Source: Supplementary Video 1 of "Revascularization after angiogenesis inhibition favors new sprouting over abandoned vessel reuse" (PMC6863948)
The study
The authors place sutures in the cornea of wild-type male Wistar rats to make blood vessels grow in from the limbus for 7 days, remove the sutures so that vessels regress for 30 days, then re-suture the same cornea and follow the vasculature for up to 4 days (revascularization phase).

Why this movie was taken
It shows the vascular bed of a live rat at day 4 after re-suturing, by in vivo confocal microscopy. Single greyscale panel; no fluorescent marker is described, and brightness is reflected light. The field includes persistent vessels (vessels that remained through the regression phase) and, marked by the arrow, an attached basement membrane sleeve (ebms), the remnant of a regressed vessel. Breathing causes motion artifacts, so the view can shift. 26 frames, 384 by 384 pixels; frame interval and scale are not given.

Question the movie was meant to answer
During revascularization, what is the state of blood flow in the persistent vessels and in the attached sleeve?

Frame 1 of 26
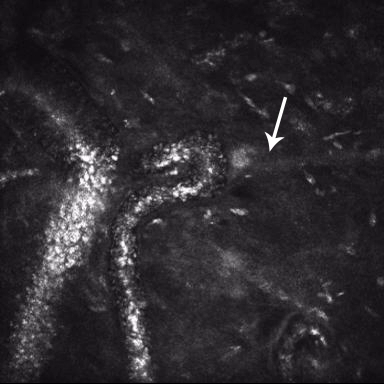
The cornea normally excludes blood vessels; here inflammation from sutures first drew vessels in from the limbus, and the second suturing has now re-stimulated a bed that had partly regressed. Vessels that survived keep an endothelial tube able to carry blood, whereas a regressed branch loses its endothelium and leaves its basement membrane as a sleeve. In tumours, endothelial cells reoccupy such sleeves soon after anti-VEGF treatment stops; in the sutured rat cornea after long regression they were reported not to (PMC8080572). The question is whether blood enters this one at day 4.

Two persistent vessels are filled with blood cells, which reflect light as densely packed grains: a wide trunk and a slimmer vessel that bends back on itself in a hairpin. The trunk's bright column narrows where the vessel turns away, but the dark-bordered channel around it stays broad and holds scattered grains, so the vessel probably leaves the focal plane rather than tapering. Their open, filled lumens suggest perfusion, but one frame cannot separate flowing from stalled blood. The sleeve runs outward from near the hairpin's bend as a faint, thin strand without that granular column, consistent with an unperfused remnant, though blood slightly out of the focal plane could be missed. A hazy reflective body sits at its base, perhaps a cell or the sleeve's junction with the vessel. The small bright bodies scattered through the stroma are probably infiltrating leukocytes, though some could be activated keratocytes.

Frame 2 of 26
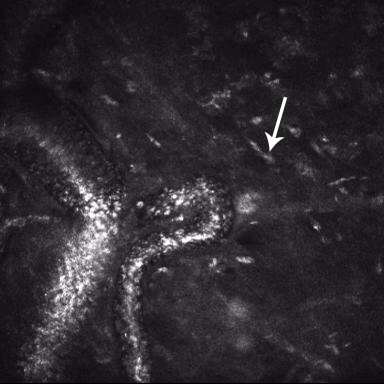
Blood is probably moving through both persistent vessels. Breathing shifted the whole field, so the arrow no longer lies on the sleeve, but the stromal cells kept their positions relative to one another while the grains inside the trunk and the hairpin rearranged. Blood cells carried along an open lumen would do this. Two frames cannot give direction or speed, and a small focus change could account for some of the new texture.

A single round cell now sits in the gap between the hairpin's free end and the trunk, where none was evident before. It may be a blood cell passing through a narrow link between them, though it could be a leukocyte in the stroma.

The sleeve remains a faint strand with no column of blood cells. The hazy body at its base kept its place beside the hairpin's bend, so it looks fixed in the tissue rather than carried by flow. Nothing yet shows blood entering the sleeve.

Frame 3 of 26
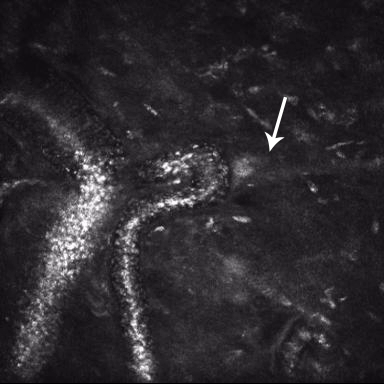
Blood still appears to be moving through both persistent vessels. The round cell in the gap between the hairpin's free end and the trunk has gone, while the stromal cells around it kept their arrangement as breathing shifted the tissue. That favours a blood cell in transit over a leukocyte lodged in the stroma, so a narrow or slightly out-of-plane channel may link the two vessels, though a small focus change could also have hidden it. The grains in the trunk and both limbs of the hairpin have rearranged again, as expected of flowing cells, but no single cell can be followed well enough to give direction.

The sleeve still extends from beside the bend as a faint strand without a granular column, and the hazy body stays fixed at its base, so there is still no sign of blood entering it.

The shift also brought back a curved, grain-containing structure farther off that was already in view in the first frame. It is probably another vessel loop, and the grains inside its unchanged border are arranged differently from before, hinting that blood moves there too.

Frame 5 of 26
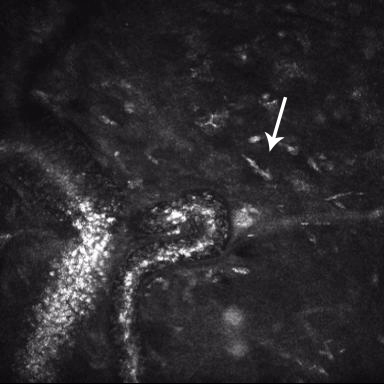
The sleeve now looks physically joined to the hairpin vessel, yet still carries no visible blood. A slightly better focal plane resolves it as a continuous, smooth strand that widens toward the bend, with one edge reaching the vessel wall. This fits a basement membrane remnant left anchored to its parent vessel. The short bright dashes along it keep their place relative to the tissue, so they do not indicate flow. The body at its base is now a rounded, textured structure, possibly a leukocyte or an endothelial stump, or a knot of matrix at the junction. Two similar round bodies in the stroma have sharpened rather than arrived.

The grains keep changing in the trunk and in both limbs of the hairpin, so perfusion remains likely there. The bright cluster near the hairpin's free end changed shape from frame to frame, as a passing group of blood cells would. Only a short dash just below it, in the gap between the two limbs, kept both its form and its place, so that dash is more likely wall or neighbouring matrix than blood.

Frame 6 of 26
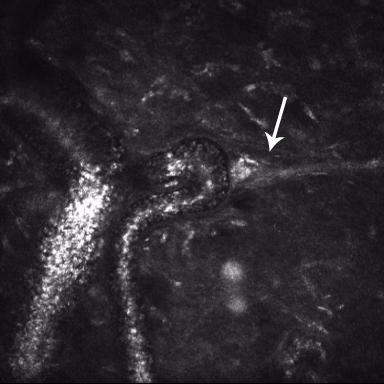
The sleeve still carries no visible blood, and its structure now looks more clearly like an anchored matrix remnant. A small focus change resolves it as fine, lengthwise strands that converge away from the vessel and fan out toward the hairpin's bend, as a collapsed or folded basement membrane tube might. The bright dash along it moved only with the tissue, so nothing is seen travelling inside.

The textured body now appears wedge-shaped and seated in the sleeve's widened mouth, against the bend. That place makes a plug at the junction plausible: in this type of rat cornea, dense type IV collagen was found where sleeves meet perfused persistent vessels and was proposed to seal them from flow (PMC8080572). A cell or short endothelial stump inside the base would look similar in reflected light. The sharper plane could explain the new outline, and the body shows no advance along the sleeve.

In the trunk and the hairpin's long limb, the grains have rearranged again, consistent with continuing flow. The cluster near the hairpin's free end was also replaced, while the short dash between the limbs stayed put, so blood appears to be moving there too.

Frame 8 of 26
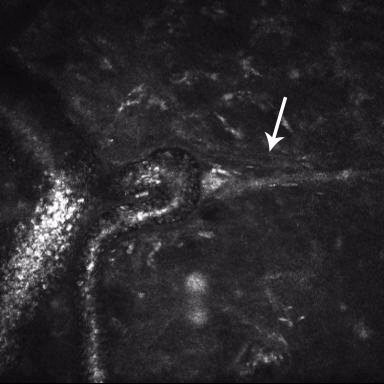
The two persistent vessels still behave as perfused tubes, while the attached sleeve stays empty at the level this plane can show. In the trunk, the packed grains form a wholly new pattern in each frame, while the stromal cells and the sleeve's base kept nearly the same appearance as breathing moved them. The optical plane therefore hardly changed, and passing blood is much the likelier cause. Some grains now stand out as separate bodies, probably single blood cells, but they are replaced too completely between frames to give direction.

In the hairpin, the brightest grains form a narrow core bordered by a dim, finely grained rim around the bend. Blood cells often concentrate centrally in small vessels, leaving a cell-poor margin, but an oblique optical cut could look the same. Near the free end, the short dash between the limbs has kept its place while nearby grains changed, which favours wall or neighbouring matrix over blood stalled throughout that segment.

The sleeve's wedge-shaped body and distal nodule moved only with the tissue, so neither reports flow or advance along the sleeve.

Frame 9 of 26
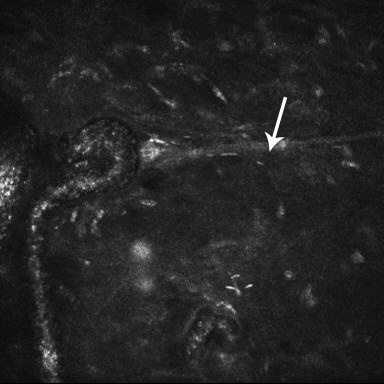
Blood cells are probably still moving through the hairpin vessel, and their load along it varies. The bright, nearly continuous core in the limb leading into the bend has broken into separate clumps with dimmer gaps and spread across more of the lumen. The earlier central core was therefore probably a passing arrangement of cells rather than a stable stream, though a focus change could contribute. The finely grained rim around the bend persists as a layer, but its individual grains differ while the dark border outside it has not changed. It is therefore more likely a cell-poor part of the lumen than the wall itself. Near the free end, the short dash again holds its place, now resolved as a row of small grains, consistent with wall or matrix.

Breathing has carried most of the trunk out of view, leaving its flow untested here, and exposed more of the distant curved structure. Its grains and dim border resemble those of the hairpin, supporting a second vessel loop.

The sleeve's basal body, dashes and distal nodule moved together with the tissue, and no blood column has entered.

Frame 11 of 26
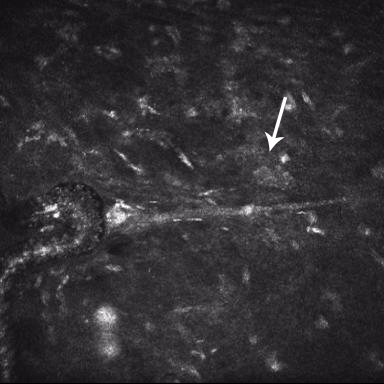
Blood is probably still moving through the hairpin vessel, and the finely grained rim around its bend still looks like part of the lumen. Separate small grains have appeared in that rim in new positions, inside a thin dark border that stays put. The border more likely marks the wall, and the rim a cell-poor plasma layer carrying scattered blood cells or platelets, though sharper focus could also reveal wall texture. The core leading into the bend has become narrow and nearly continuous again, so cell packing keeps changing.

Near the free end, the short dash has held its place again, while a brighter elongated body and a spot have appeared beside it. They may be blood cells passing or pausing there, or wall brought into focus. Before the second loop largely left view, its grains had rearranged, hinting at flow there too.

The sleeve's basal body and distal nodule brightened, but the stroma brightened with them, and their spacing did not change. Its far strand looks slightly beaded, yet no blood column has entered.

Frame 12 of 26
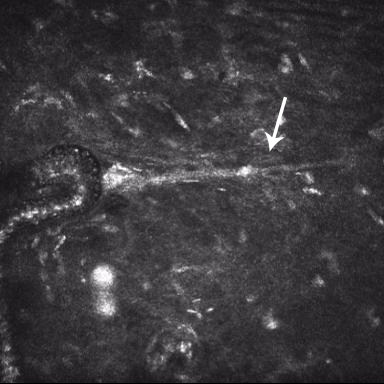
Blood cells probably keep passing through the hairpin vessel, including the segment near its free end. The elongated body and spot that lay beside the short dash have given way to a diffuse patch of small grains, so they fit slow or paused blood cells that have moved on. The dash itself has only faded, leaving a faint trace in the same place, so it can still be wall or matrix slipping out of the optical plane. The bright core of packed cells now runs along the limb and curves partway around the bend, while the dimmer rim again holds small grains in new positions inside the same dark border, supporting a cell-poor layer within the lumen.

The sleeve looks brighter and grainier between its basal body and the nodule, but the whole field, including empty stroma, has brightened by a similar factor since the bright trunk left view. An automatic change in detector gain or display is therefore the likely cause, not blood entering. The basal body and nodule keep their spacing, and the sleeve thins beyond the nodule without a blood column. The second loop is back in view, only partly resolved.

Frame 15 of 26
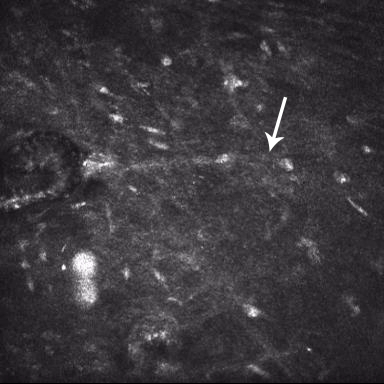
Blood is very probably flowing through the hairpin, and the evidence is now firmer. After an initial change of depth, the stromal cells kept nearly the same appearance and spacing while the blood-cell core kept changing: separate clumps reached the inner side of the bend, then the core broadened, then it narrowed in the long limb and faded around the bend. Passing cells explain this better than focus alone, though the last dimming could be partly optical. The rim beside the wall and the short dash between the limbs both faded with the change of depth, so their brightness depends on focus. The direction of flow still cannot be read. Grains in the rounded profile of the probable second loop also rearranged, suggesting flow there.

The sleeve became thinner and dimmer against the stroma, and its far end dropped out of view when the depth changed, so that strand lies partly outside the new plane and has not emptied of anything. Its base now resolves into lengthwise streaks fanning toward the bend. That favours folded matrix or a stretched cell over a rounded leukocyte. The base and nodule moved only with the tissue, and no blood column is visible.

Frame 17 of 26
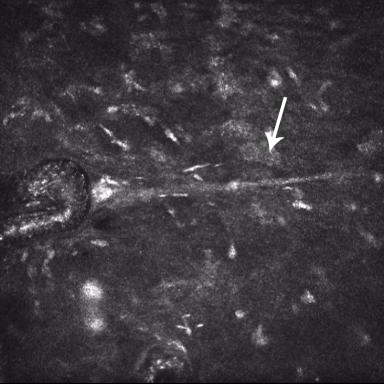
Blood cells probably keep moving around the hairpin's bend. Once the optical plane returned closer to the sleeve, separate bright clumps lay within the bend; they then gave way to a field of finer grains, while the dark border held its outline. The packed core in the long limb now reaches farther into the bend. The distribution of cells is changing inside a stable tube, though some focus change continues and direction is still unreadable. The short dash between the limbs has returned at its old place along with the plane, so it is a fixed structure, probably wall or matrix, and not paused blood.

The sleeve is again continuous from the bend to well beyond the nodule. Its far strand reappeared together with a change in the surrounding stromal cells, so this is the same remnant back in focus, not regrowth or filling. The nodule and the thin dash along the sleeve's edge kept their spacing, and no blood column is visible.

The base again shows a compact, wedge-shaped body with a separate streak beside it. I would soften the last note: folded or densely packed matrix and a cell could both be present at different depths, and an endothelial stump or leukocyte remains possible.

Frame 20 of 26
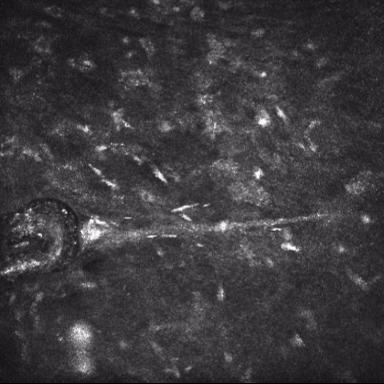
Blood cells are very probably travelling right around the hairpin's bend, so its two limbs appear to be one continuous perfused channel. Separate bright grains first spread through the outer lumen in changing positions; then a smooth curved band of packed cells formed, following the bend from the long limb, with scattered small grains outside it. Cells sorted into a stream with a cell-poor layer beside the wall would look like this, though a slight focus change may have sharpened the band, and direction is still unreadable. A short dash on the inner side of the bend kept its place, so it is more likely wall or neighbouring matrix than flowing blood.

The sleeve shows no such turnover. Its wedge-shaped base, edge dashes and nodule kept their spacing as the tissue shifted, and the vessel's dark border still separates lumen from base. In this plane there is no visible opening for blood to enter.

Grains in the second loop rearranged again before it left view, supporting flow there.

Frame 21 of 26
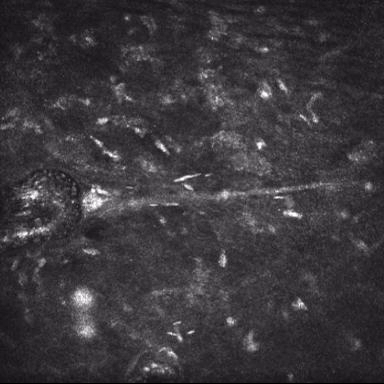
Blood cells are very probably still turning over inside the hairpin. The smooth band of packed cells that followed the bend has broken up: the long limb keeps its dense core up to the bend, the curve beyond holds only scattered grains, and a bright clump now lies toward the other limb. The band was therefore a passing arrangement of cells, not a fixed part of the wall. Fine grains crowd the outer lumen just inside the dark border, which looks more ragged, probably because breathing moved the tissue during the scan. Direction remains unreadable.

The sleeve again shows no turnover. Its wedge-shaped base, edge dashes and nodule shifted with the stroma and kept their spacing, and the nodule only dimmed slightly, as focus could explain. A fine line curving from the base into the strand supports folded matrix anchored at the vessel. No blood column has entered.

The second loop is back in view, with grains inside its border.

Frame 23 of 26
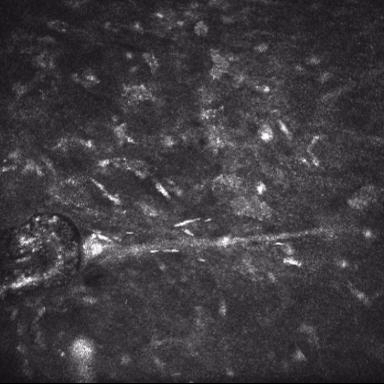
Blood cells are very probably still being replaced around the hairpin's bend, and the layer beside its wall has changed too. A loose curved band of cells first re-formed along the inner part of the bend, then broke into separate bright grains, while the core in the long limb became narrow and continuous again. Some of those grains are coarse and now lie within the outer layer at the crest, with a few more toward the long limb, while the stretch between them stays sparse as a darker crescent inside the border. The stroma and sleeve kept nearly the same sharpness over this interval, so this is better explained by cells entering a cell-poor plasma layer than by a change of depth or fixed wall texture. Direction remains unreadable.

The sleeve's nodule brightened slightly again without moving along the strand, so its earlier dimming was probably focus. The basal body looks rounder beside its separate streak, which keeps a cell or endothelial stump possible, but it has not advanced and no blood column has entered.

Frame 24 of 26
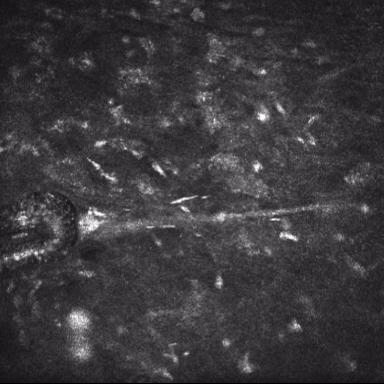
Blood cells are very probably still passing through the hairpin. The bright grains that lay at the crest of the bend are gone, a looser haze of grains now fills the curve, and the long limb's nearly continuous core has become a row of separate clumps. This happened while the stroma and sleeve mostly shifted together with breathing, so changing cell packing explains it better than movement of the vessel, though a slight depth change may soften the curve. The outer crescent stays dark with only a few small grains, as a cell-poor layer would. A short dash between the limbs kept its place again, so it is more likely wall or matrix than blood. Direction remains unreadable.

The sleeve shows no comparable turnover. Its base again looks wedge-shaped, merging with the neighbouring streak, so the rounder outline noted last time was probably focus rather than a cell changing shape. The base, edge dashes and dimmer nodule kept their spacing, and no blood column has entered.

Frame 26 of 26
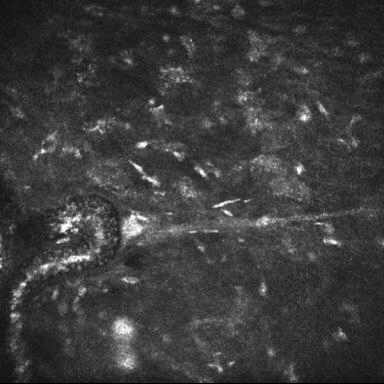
Blood cells are very probably still flowing through the hairpin, and its cell-poor layer has filled again. Fine grains have returned to the dark outer crescent, first in part of the curve and then along most of it, while the dark border held its outline. This supports that layer being lumen that cells enter and leave, although focus may add some texture. The long limb's core first gathered into a dense clump before the bend, then became a nearly continuous column. Breathing has exposed more of this limb, so its greater length is not growth. Near the free end, scattered grains gave way to a bright cluster, while the short dash between the limbs stayed fixed.

The sleeve's base, edge dash and nodule moved only with the stroma, and no blood column entered. At day 4, this sleeve therefore appears attached but unperfused beside a perfused persistent vessel. Plasma without cells, or an opening outside this plane, cannot be excluded, and flow direction remains unreadable.

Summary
The normally vessel-free cornea grew vessels under suture-driven inflammation, lost some of them, and was then stimulated again. Vessels that persisted keep an endothelial tube, while a regressed branch leaves a basement membrane sleeve. Endothelial cells reoccupy such sleeves in tumours after short treatment, but in sutured rat corneas after long regression they were reported not to; there, persistent vessels dilated, filled with packed erythrocytes and made new sprouts (PMC8080572). The frame interval is unknown, so times are frame numbers.

In frames 1–8, blood-cell grains filled the wide trunk and the hairpin vessel and were rearranged in every frame; breathing then carried most of the trunk out of view. In the hairpin, cell packing kept changing inside a stable dark border: the core broke into clumps by frame 9, ran nearly continuously by frames 11–12, followed the bend as a smooth band at frame 20, and dispersed at frame 21. The layer beside the wall gained coarse grains at frame 23, lost them at frame 24 and refilled over frames 25–26. A probable second vessel loop, seen from frame 1, also changed its grains.

The sleeve stayed attached beside the bend. Its wedge-shaped base, edge dash and nodule moved only with the stroma. It brightened with the whole field over frames 10–12, probably through gain, and dimmed with a depth change in frames 13–15. No column of blood cells entered it.

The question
The movie answers this largely. Blood is very probably flowing through the trunk and the hairpin, because their cells were redistributed while the surrounding stroma kept its appearance. The trunk shows this most strongly, best in frames 6–8 when focus was nearly unchanged; the hairpin shows it best in frames 6–8, 13–15 and 17–26. The grains showed no consistent displacement along the hairpin between frames, so direction and speed are unreadable. Without an earlier view of the same vessels, the movie cannot show that flow or width has increased.

The attached sleeve shows no blood-cell flow at day 4. It is well resolved in frames 6, 12, 20 and 26, with neither a granular column nor a visible opening to the vessel, and in frames 16–26 its texture stayed far steadier than the blood in the hairpin. Plasma without cells, rare cells passing between frames, or a connection outside this plane cannot be excluded.

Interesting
1. A compact, reflective wedge-shaped body sits in the sleeve's mouth against the bend from frame 6 to frame 26 and never advanced. A dense plug of type IV collagen is a leading reading: such deposits were found where sleeves meet perfused persistent vessels and were proposed to seal them off (PMC8080572), and the study's own stained volume at a junction shows one. An endothelial stump, a leukocyte or a pericyte is not excluded, because reflected light does not identify it. Staining this same site for collagen IV, CD31, CD45, NG2 and nuclei would separate these.

2. The hairpin has a rim of sparse small grains outside its packed core, emptying and refilling in frames 23–26. This could be a cell-poor plasma layer carrying platelets or scattered cells. I am moderately confident; an oblique optical cut could mimic it, and the rim dimmed strongly when depth changed in frames 13–15. Depth stacks with labelled plasma and platelets, plus fast imaging, would test it.

3. A nodule stays fixed along the sleeve, at a constant distance from its base in frames 10–26. It could be a matrix knot, a macrophage or pericyte on the sleeve, or a trapped cell remnant. Confidence is low, though the study reports that its stained sleeves lacked nuclei, which favours matrix or a cell lying outside. NG2, macrophage and nuclear stains with collagen IV, plus imaging at later days, would show whether it is cellular and whether regrowth passes it.

